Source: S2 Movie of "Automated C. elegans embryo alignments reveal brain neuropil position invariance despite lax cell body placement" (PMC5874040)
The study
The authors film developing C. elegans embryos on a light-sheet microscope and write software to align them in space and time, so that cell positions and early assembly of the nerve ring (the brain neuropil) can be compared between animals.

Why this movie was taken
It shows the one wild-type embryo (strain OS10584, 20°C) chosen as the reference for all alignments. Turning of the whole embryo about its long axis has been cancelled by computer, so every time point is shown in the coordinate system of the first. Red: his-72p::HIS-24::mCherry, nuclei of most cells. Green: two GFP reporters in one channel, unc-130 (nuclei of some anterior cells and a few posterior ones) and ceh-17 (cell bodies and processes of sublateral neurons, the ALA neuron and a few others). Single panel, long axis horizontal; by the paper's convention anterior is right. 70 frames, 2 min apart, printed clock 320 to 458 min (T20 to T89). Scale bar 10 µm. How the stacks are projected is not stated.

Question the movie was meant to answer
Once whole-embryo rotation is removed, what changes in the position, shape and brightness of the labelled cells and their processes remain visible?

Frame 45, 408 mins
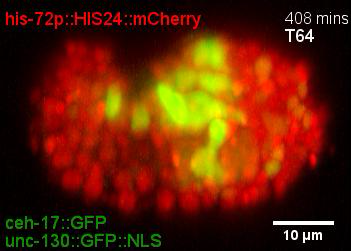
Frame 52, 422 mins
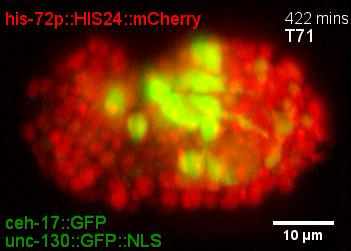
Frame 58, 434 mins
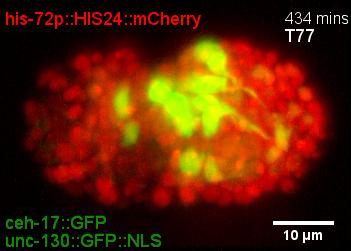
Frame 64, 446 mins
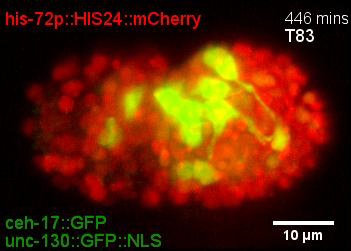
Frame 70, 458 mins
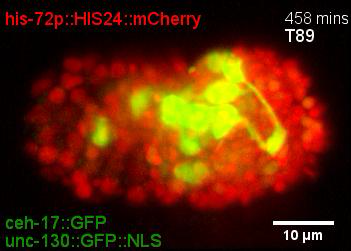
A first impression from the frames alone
The loop may close because the target cell comes to a paused neurite, not because the neurite grows the last stretch. Seen: the first process lengthens quickly until about 416 min, then its tip barely advances and stops about 2 µm short of the dorsal front cell. Meanwhile that cell brightens, shifts ventrally and elongates towards the tip, and the gap is gone in projection by about 440 min. Inference: the final link could come from the target moving or sending out its own short process, with the first neurite pausing. This differs from simple axon arrival. If the target is ALA, established work that ALA sends neurites ventrally into the ring would fit. Dim distal tips and projection overlap are the main alternatives.

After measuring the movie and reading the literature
Brain ring closes mostly by nerve-fibre growth
In one worm embryo, the first nerve fibre of the brain ring did not stop early: it kept growing until it was about one micrometre from the ALA neuron in the projected image, while ALA brightened, narrowed and shifted sideways, and the movie cannot show which of them made the final contact.

The nerve ring of the worm closes when pioneer axons from the two sides meet at the dorsal midline. The reader asked whether, at the end, the target cell comes to a paused axon. The tests that would settle this, a 3D track and separate colours for ALA and the sublateral neurons, cannot be run on these projected one-colour movies. What follows rests on one embryo, shown in S1 and S2, and a noisy second one in S3.

The figures identify the target as ALA and the first process as the right-hand arm of the ring. The shift called ventral is mainly circumferential.

The early pause is not there. Two independent measures show the tip advancing 2.2 to 3.1 µm between 416 and 430 min, no slower than before. The projected gap falls from 2.0 to 1.0 µm, even though ALA's facing edge recedes as the cell narrows. Neurite growth therefore does most of the visible closing in this embryo (1 of 1).

ALA does change. Its signal doubles, its centre moves about 1.9 µm and it narrows from about 2.8 to 1.8 µm. The elongation is smaller than it first looked: once overlapping nuclei are kept out, it is a transient of about 1 µm, and the second embryo does not show it (0 of 1). From 430 to 438 min ALA moves a further 1.1 µm while the tip hardly advances. Only in this window does the reader's idea survive. The cause of ALA's movement is untested. Of four nearby nuclei, two barely move, one moves partly with ALA and one moves against it, so local shear is possible.

Depth is the main limit. S1 and S2 view the embryo at different roll, and the tip-to-ALA offset differs between them by about 2.1 µm at 422-424 min. The two were thus at different depths then, by roughly 2 µm or more (inference). When the bridge appears the views nearly coincide, so contact and growth along the line of sight cannot be tested. RMED and the left bundle carry the same label.

In S3 a gap of 1.3-1.8 µm also precedes filling by about 432 min (1 of 1).

The source paper already proposes ALA as a guidepost where the arms cross, and the figures I opened show the ring only after closure or as a scheme. The nearest paper reports that the pioneer tips meet beneath the ALA nucleus and that ALA has grown bilaterally by comma stage. What remains new is a two-minute time course of gap and ALA shift in one embryo. ALA docking onto a waiting tip is unproven.

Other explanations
1. Reader's version (neurite pauses 2 µm short from 416 min, target supplies the link): about 0.05. For: ALA shifts. Against: tip advance and gap of 1.0 µm at 430 in 1 of 1 embryo; ALA's facing edge recedes.
2. Weaker form, ALA supplies only the last micrometre or less (430-438 min): 0.10. For: 1.1 µm shift while the tip is static in projection, lower end tapering towards the tip's row in S1. Against: elongation shrinks to about 1 µm once nuclei are excluded and is not seen in the S3 test embryo (0 of 1).
3. Depth growth or overlap makes the late pause: about 0.35 as contributor. For: stereo disparity. Against: the bridge looks alike in S1 and S2 after 436, though the views nearly coincide by then.
4. Brightening of a dim tip or ALA rim: about 0.3 as contributor to gap filling. For: signal doubles. Against: half-height measures and centroid shifts.
5. Residual roll or local shear moves ALA: about 0.3 as contributor. For: ALA moves the same way in uncorrected S1; 1 of 4 nuclei moves oppositely and 1 of 4 moves 6-8 px the same way. Against: the other 2 move 3 px or less.
6. The link is RMED or the left bundle: about 0.25, not excluded (same GFP).

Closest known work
PMC9213002 (opened), nearest. Same: left and right SIAD/SMDD tips meet beneath the midpoint of the ALA nucleus at comma stage; ALA and RMED have grown bilaterally there. Left as new: only a 2-min time course of the projected gap and of ALA's shift and narrowing in one embryo.
PMC5874040 (source, opened): ALA as possible guidepost; no dynamics.
PMC4764590 (opened by keyword): ALA carried passively with seam cells after twitching; later stage.
PMC8843091 (opened by keyword): AIB neurites meet at the dorsal midline, then retrograde zippering; different cells.
PMC5253673 (opened by keyword): RIV/AVB axons laid down by soma movement; different cells, no target approach.

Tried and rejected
Path-based tip reading after frame 57 (dips along the shaft are picked) and in S3 from about frame 54. S1 disparities before 418 min (path or pharynx haze). Column-profile ALA length as a measure of elongation (nuclei overlap; replaced by blob measure). The blob measure at the 0.6 level also merges with nuclei in many frames, so only the 0.7 level is used, and it fails at 416 min. The nuclear jitter measure in S3 returned zero for every frame, so it failed and gives no control. S1-S2 roll angle not solved; bounds only. Red phase correlation too coarse. Searches gave nothing closer; Rapti 2017 and Moyle 2021, cited by PMC9213002, were not read.

